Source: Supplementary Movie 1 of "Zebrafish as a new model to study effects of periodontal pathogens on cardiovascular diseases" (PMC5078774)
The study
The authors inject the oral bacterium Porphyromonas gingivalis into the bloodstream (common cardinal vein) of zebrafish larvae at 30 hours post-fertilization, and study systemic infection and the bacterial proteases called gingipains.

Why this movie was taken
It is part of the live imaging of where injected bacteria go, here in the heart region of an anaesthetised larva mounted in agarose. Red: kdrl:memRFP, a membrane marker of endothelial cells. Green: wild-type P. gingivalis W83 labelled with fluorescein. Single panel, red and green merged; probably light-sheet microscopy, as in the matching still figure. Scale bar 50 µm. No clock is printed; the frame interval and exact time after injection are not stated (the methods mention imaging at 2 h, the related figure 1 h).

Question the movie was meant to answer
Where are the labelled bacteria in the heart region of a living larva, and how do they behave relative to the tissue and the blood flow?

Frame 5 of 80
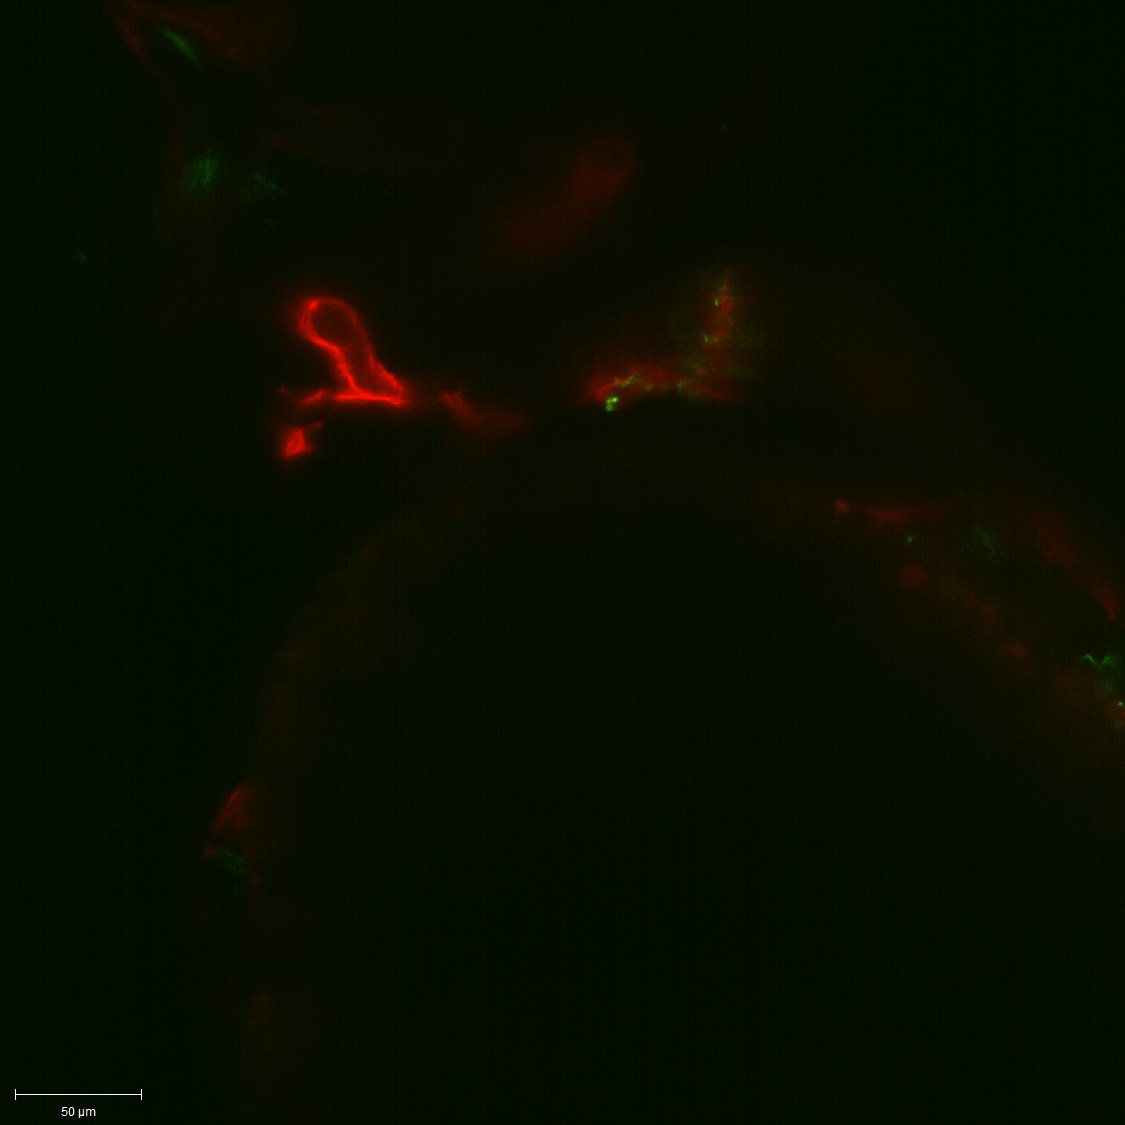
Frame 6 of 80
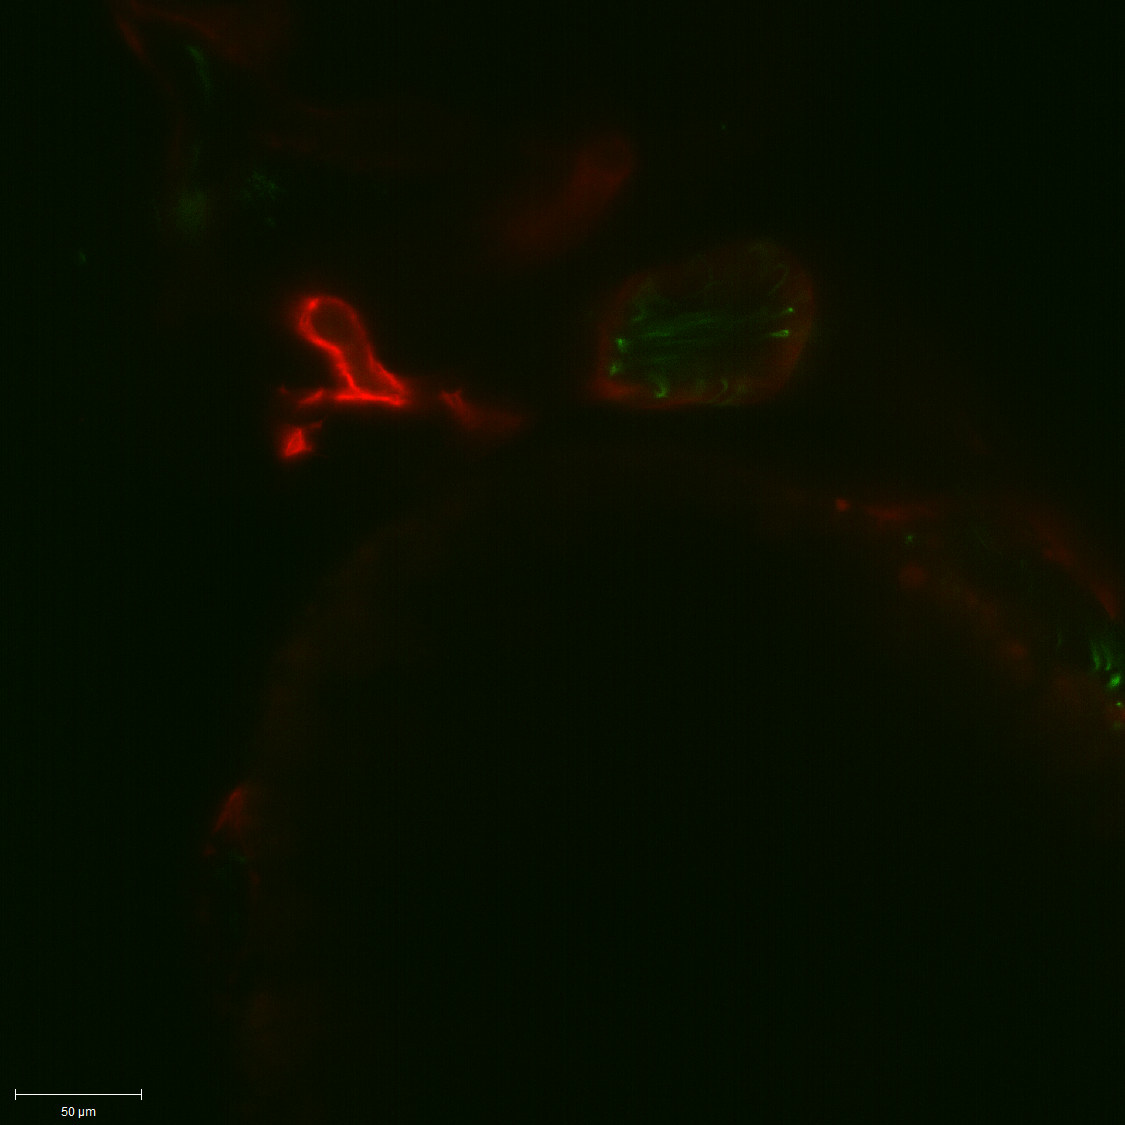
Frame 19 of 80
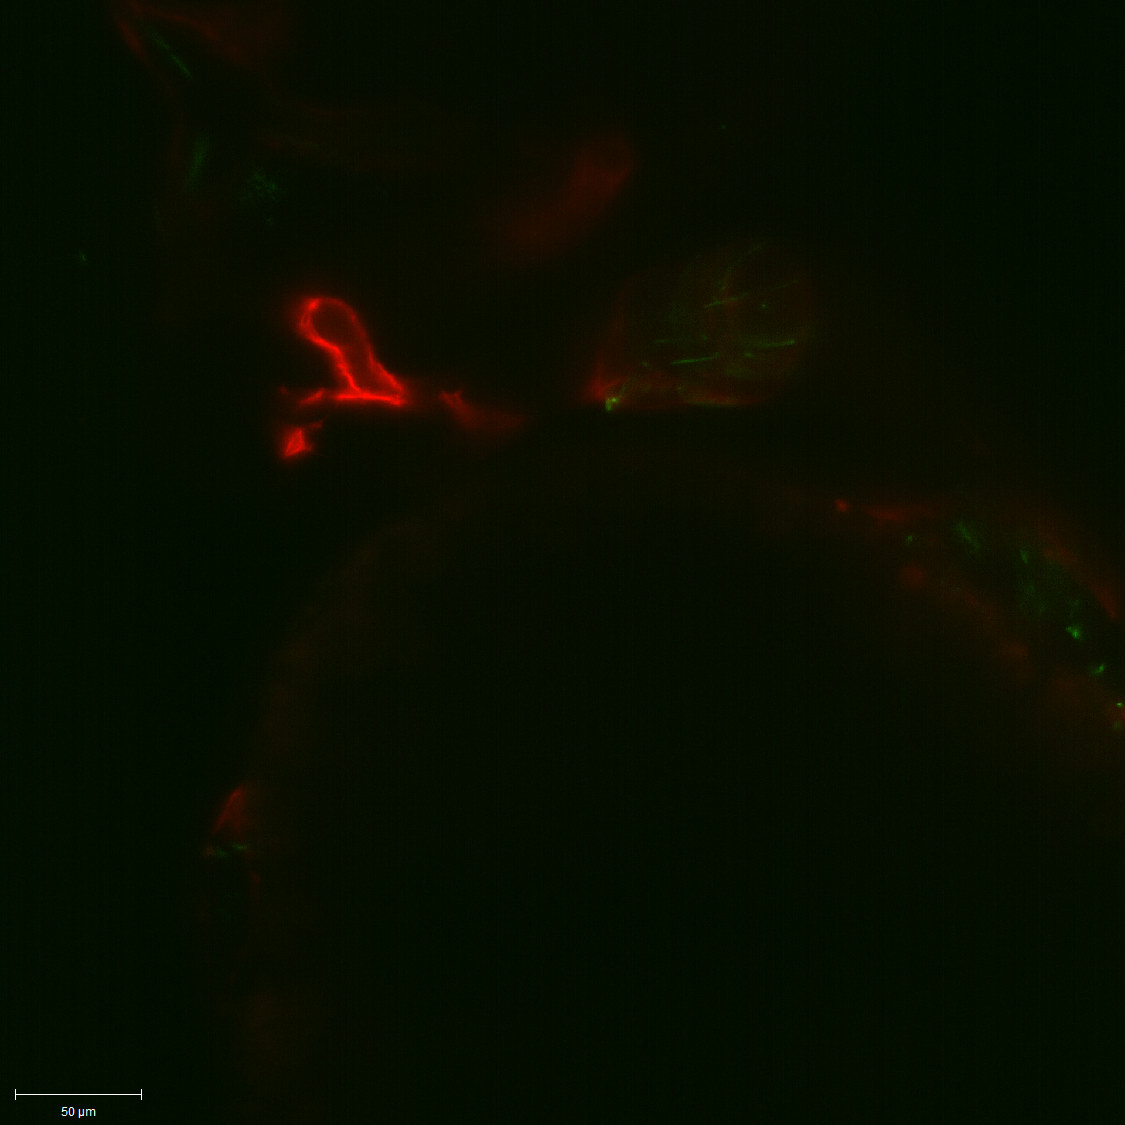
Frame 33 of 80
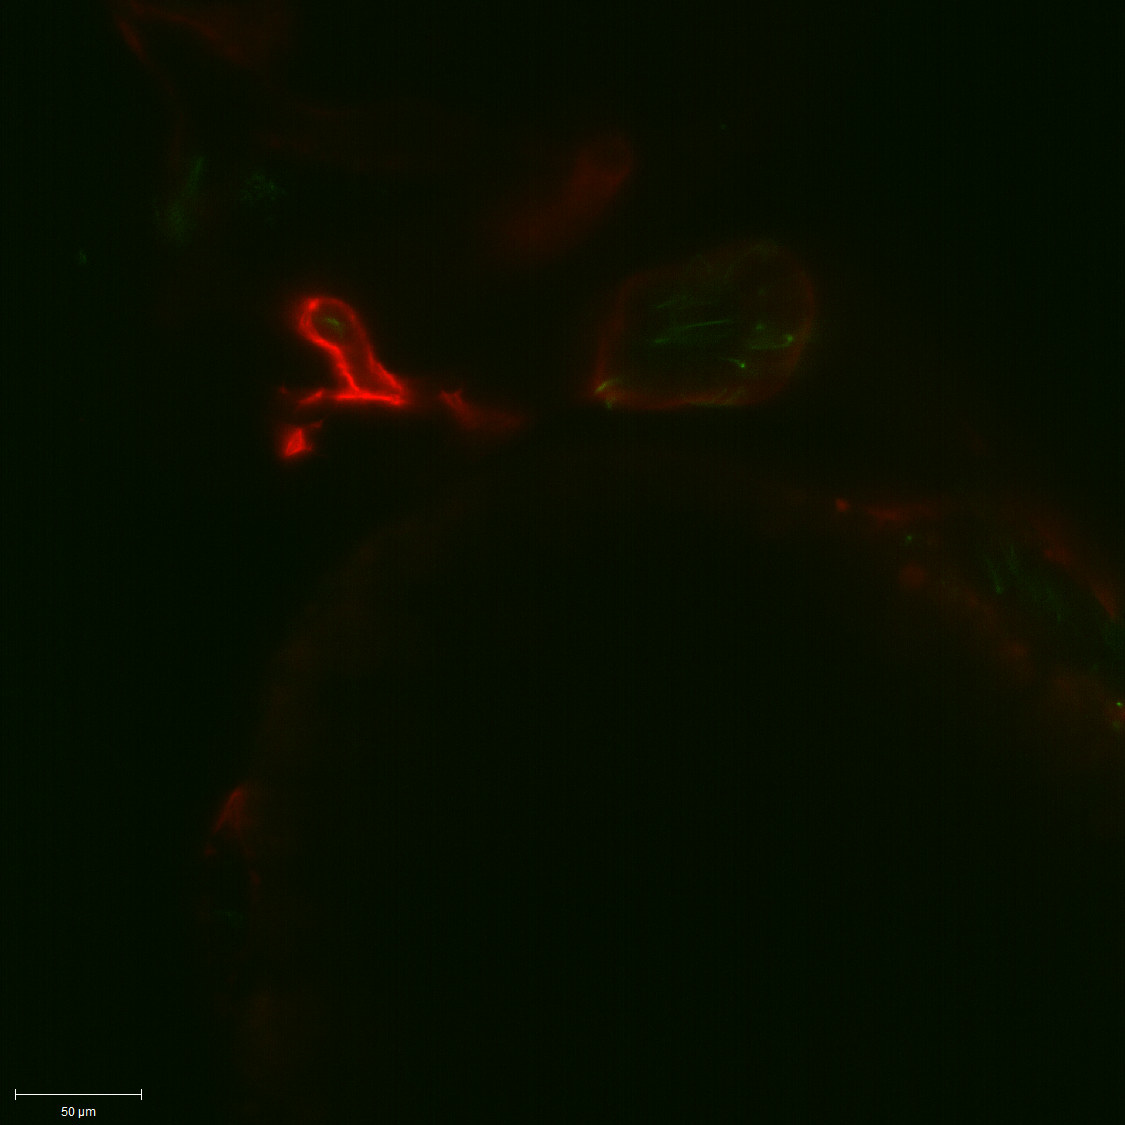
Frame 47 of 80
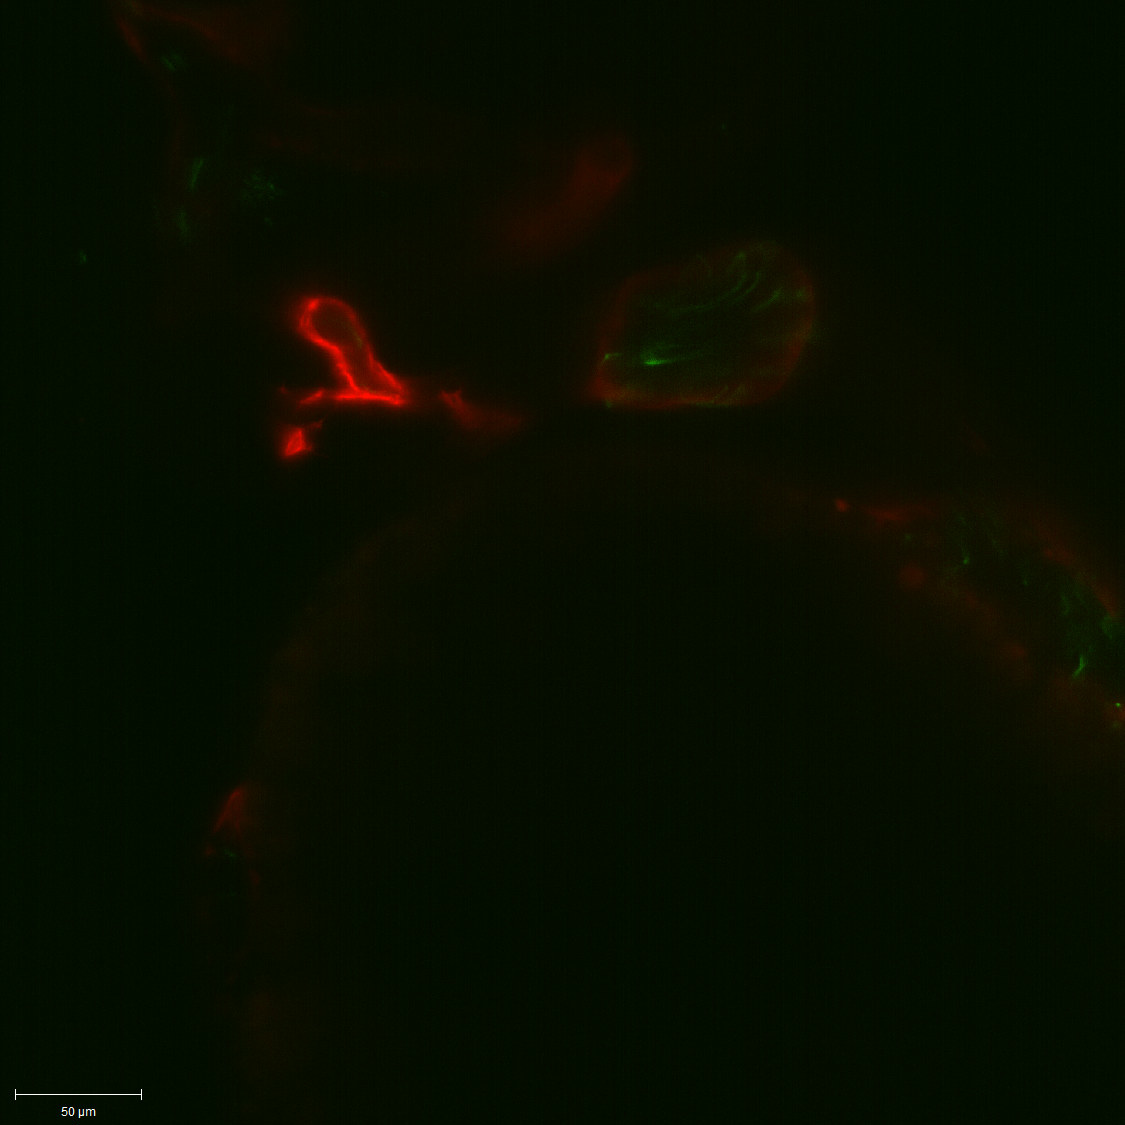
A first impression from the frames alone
Held bacteria may sit beside the collapsed endocardial band, possibly on its tissue side. Seen: in the collapsed chamber (frames 5, 14, 23, 32, 46, 50) the front fluorescein cluster lies at or just outside the lower edge of the kdrl:memRFP band, and several rear-limb spots lie along one side of it. Inference: when the lumen is almost closed, bacteria on the luminal face should be pressed into the middle of the band between the two endothelial sheets. An eccentric position would fit cells inside the endothelium, in the cardiac jelly beneath it, or inside attached phagocytes. Established: at this age a cardiac jelly separates endocardium from myocardium. A registration offset between channels or a residual lumen on that side could mimic this, although the rear-tip pair in frames 59 and 64 seems to lie on both sides of the band, which argues against one uniform shift. The notes left adhesion versus uptake open; this position offers a way in.

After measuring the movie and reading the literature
Held bacteria flank the collapsed heart lining
In one larval fish, injected mouth bacteria stuck in the heart come back beside the squeezed-shut inner lining on each of 17 beats, but the main clump sits on one of two lining sheets, so this single view cannot show whether any lie on the blood side, inside the cells or behind them.

The decisive test, which side of the membrane the bacteria are on, cannot be run on this movie: one plane, one animal, no marker of jelly, muscle or phagocytes. What can be tested is where they lie relative to the endothelial membrane when the chamber is shut.

The first reader's observation holds. The endocardium folds into an L-shaped red band, and held green objects return beside it on all 17 beats. The front cluster lies about 5.8 µm below the band's midline in 24 of 24 collapsed frames, three smaller front spots 3.8-5.2 µm below it in every frame where they were detected. In the rear limb two spots lie to the left (24 of 24 and 22 of 24 frames) and one to the right (22 of 22). One object at the junction is central on average. Opposite signs, and a static match within one pixel in the usable regions, exclude a uniform shift between channels.

The inference is weaker. It assumed that the closed band is a single line, with blood-side bacteria pressed into its middle. Occluded embryonic endocardium is indeed described as a flat band flanked by jelly. Yet here the front limb is two red lines with a resolved dip in 17 of 19 frames, about 6 µm apart at the cluster. I traced the lower line only where no held bacteria lie and extended it to the cluster. The cluster's centroid is within 1 µm of it in 19 of 19 frames; its brightest point is more than 1 µm outside in none and slightly on the inner side on average. Being far from the midline is therefore not evidence of crossing for the cluster.

Some measurements go the other way. A dim lobe of the cluster is more than 1 µm outside in 9 of 19 frames, and two small spots fit 2-3 µm outside, though the sheet is only a shoulder there. In the expanded chamber the cluster sits at the wall's outer half-maximum. The rear spots could not be compared with separate sheets. Uptake, early passage or attached phagocytes could explain these; so could curved membrane out of plane or an axial offset between channels, neither tested. I also drop one argument: a passing bacterium in frame 5 looked like proof of open lumen, but that frame is already reopening.

The paper prints this field as Fig. 3d and calls the bacteria adherent despite flow. It claims uptake and crossing in trunk vessels only. W83 enters endothelial cells in culture within hours, so uptake is plausible but not shown. The sight is published; the side of the endocardium stays open, with attachment to the sheets favoured.

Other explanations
1) Inside endocardial cells: an on-sheet position fits equally well; endothelial uptake of this bacterium is established in culture (PMC7170297) and claimed for trunk vessels in the source paper; no test available here. About 14%.
2) Beneath the endothelium, in the jelly: fits the two small front spots (2-3 µm outside by a weak fit) and the dim lobe (9 of 19 frames); against, the cluster's main peak is more than 1 µm outside in 0 of 19. About 8%.
3) In phagocytes attached to or beside the wall: the cluster is several µm long and lobed and the paper shows phagocytosis at 1 h; no marker here. About 11%.
4) Channel offset: a uniform lateral shift is rejected (static match within 1 px in the usable regions; rear spots on opposite sides in 24/24, 22/24 and 22/22 frames). An axial offset on sloping walls is untested. About 5% as the main cause.
5) Noise or bleed-through: rejected (17 beats; 3%).

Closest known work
Nearest: PMC5078774 (source, opened): same field, adhesion in the heart, crossing in trunk vessels. Left as new: only the measured position relative to the two endocardial sheets.
PMC7170297 (opened, passages): W83 enters human microvascular endothelial cells in culture by about 2.5 h; no heart or zebrafish imaging found in the passages; its reference list names a 1998 paper on invasion of aortic and heart endothelial cells, which I did not open.
PMC6463132 (opened, passages): occluded embryonic endocardium is a flat band flanked by cardiac jelly; no bacteria.
PMC12751225 and PMC7684789 (opened, passages): vascular leakage in infected zebrafish; no endocardial location found.
PMC2409441 (opened, passages): scavenger endothelium in the heart of bony fish such as cod; analogy only.
PMC11366026 (opened, passages): blood cells attached to zebrafish endocardium, almost none at 50 hpf.
PMC9665412 (opened, no match). Searches found no other direct case of bacteria on or behind the zebrafish endocardium.

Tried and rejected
Uniform lateral misregistration, bleed-through and noise. A passing bacterium as proof of open lumen at full collapse: the clear case, frame 5, is at phase 0.86, when the chamber is already reopening; in strict collapse only frames 4 and 8 gave residuals (10 and 59 px), and frame 4 was jitter of held objects on close view, so this argument is dropped. Late residuals read as bacteria below the lower sheet: phase jitter. Transient-green envelope as a luminal boundary: too sparse, and the held cluster leaked into it. First floor profile crashed and was replaced.

